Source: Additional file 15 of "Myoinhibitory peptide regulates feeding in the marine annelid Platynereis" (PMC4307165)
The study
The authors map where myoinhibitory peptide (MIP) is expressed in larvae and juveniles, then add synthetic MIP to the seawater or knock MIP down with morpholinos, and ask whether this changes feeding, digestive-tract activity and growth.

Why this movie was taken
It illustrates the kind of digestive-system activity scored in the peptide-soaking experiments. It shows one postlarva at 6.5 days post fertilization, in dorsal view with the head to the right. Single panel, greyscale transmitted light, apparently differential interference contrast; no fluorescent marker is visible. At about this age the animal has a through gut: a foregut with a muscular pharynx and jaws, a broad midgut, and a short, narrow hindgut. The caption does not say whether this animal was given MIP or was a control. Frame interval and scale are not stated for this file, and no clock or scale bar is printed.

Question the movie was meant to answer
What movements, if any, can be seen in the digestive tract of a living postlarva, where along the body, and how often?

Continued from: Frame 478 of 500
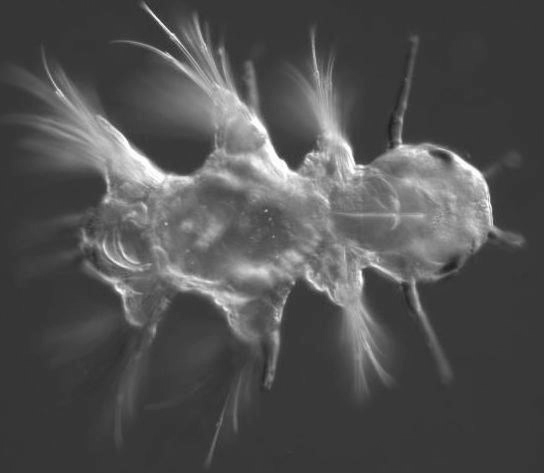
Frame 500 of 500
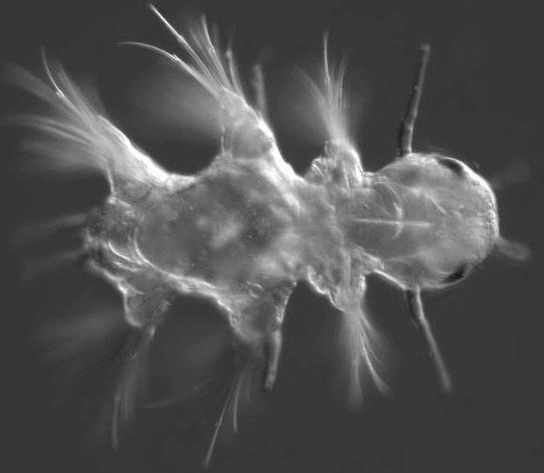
The midgut pushes the return stroke further. The front wall draws in, with folds and rounded bulges sharpening between the first and second parapodia by frames 493-496. The rear border gives way tailward from about frame 489, ending as a smooth dome. The parallel hindgut-junction folds are reduced to a few curved lines beside it. Front circular muscle probably drives fluid rearward into a relaxing rear wall. The head also swings sideways and one second-segment parapodium moves headward from about frame 479, so turning and slight tilt could change the folds' sharpness.

In the last four frames the central pale material shifts headward while the neighbouring parapodium stays put, and the front folds soften. This may be local wall stretching or the start of another reversal.

The seam stays narrow and nothing visibly leaves the hindgut. Across the movie, rear folding and end-to-end filling recur, with three headward constrictions, two of which reach the front, and two probable pharyngeal openings. That supports intermittent mixing, but without a frame interval or known treatment it gives neither a true rate nor an MIP effect.

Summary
The postlarva's midgut acts as a closed mixing chamber. Its front and rear walls squeeze and refill in turn, probably through visceral circular muscle, while the hindgut junction folds repeatedly. Both ends become active by frame 39; the front squeeze peaks near frame 82 and lets go as the rear tightens into a ridge. Three constrictions then start at the rear and move toward the head. The first crosses the midgut quickly and reaches the front by about frame 131. The second, slower, starts near frame 167 and reaches the front by about frame 215. The third, from about frame 430, stalls between the third and second parapodia and relaxes there around frames 471-476; front squeezing then refills the rear by frame 500. Between such bouts the gut can be fairly quiet, as in frames 229-254. The pharynx stays nearly still except for two probable openings, at about frames 321-337 and 342-354. Body-wall muscle probably shortens the trunk around frames 302-309 and 453-456, and the whole animal jerks and swings back around frames 361-366 and turns briefly at 412. These movements and the accompanying tilt confound some gut changes. No swallowing or outflow is visible.

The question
The movie answers it partly. Where and what are fairly clear: most movement is in the midgut, as folding at the hindgut junction, front-wall squeezing and to-and-fro filling, plus three headward constrictions (about frames 104-131, 167-215 and 430-476). The pharynx probably opens twice (frames 321-354), with tilt leaving the first less certain. How often is answered only in frames, and the timing is irregular: rear folding is present at the start and begins again near frames 80, 146, 253 and 413. With no frame interval, there is no true rate. With one animal of unknown treatment, nothing can be concluded about MIP.

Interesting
1. All three midgut constrictions run from the rear toward the head. They could return contents for longer digestion, or help water enter through the anus, though no inflow is seen. I am fairly confident of the direction, not the function. In older juveniles, gut waves persist without neurotransmission and need gap junctions (PMC5167519), so muscle coupling could carry them. Fluorescent beads or dextran, fed or added to the seawater, would separate the possible functions.

2. The two ends of the midgut often switch together in opposite senses: rear folds flatten as the front squeezes (near frames 216, 285 and 490) and appear as it releases (near 85, 146 and 412). Fluid pressure in a closed chamber would explain this, but a shared control signal is possible, and some front squeezes had no such partner. Confidence is moderate. Pressure or calcium recording at both ends would tell them apart.

3. The probable pharyngeal openings begin about 22 frames apart and have no immediate midgut response, although the front wall starts to relax soon after the second. Anterior foregut muscle is striated and midgut muscle smooth (PMC5167519), so separate control is plausible. Confidence is low to moderate, as there are only two events and the head was tilting at the first. Calcium imaging of both muscle sets in a held animal would test this.

4. Both trunk shortenings follow midgut activity: a front squeeze before frame 302 and a headward constriction before frame 453. Gut stretch might trigger body-wall contraction, but the first two constrictions had no such sequel, so chance is plausible and confidence is low. Long timed recordings could test the correlation, and inflating the gut or blocking its muscle could test the cause.

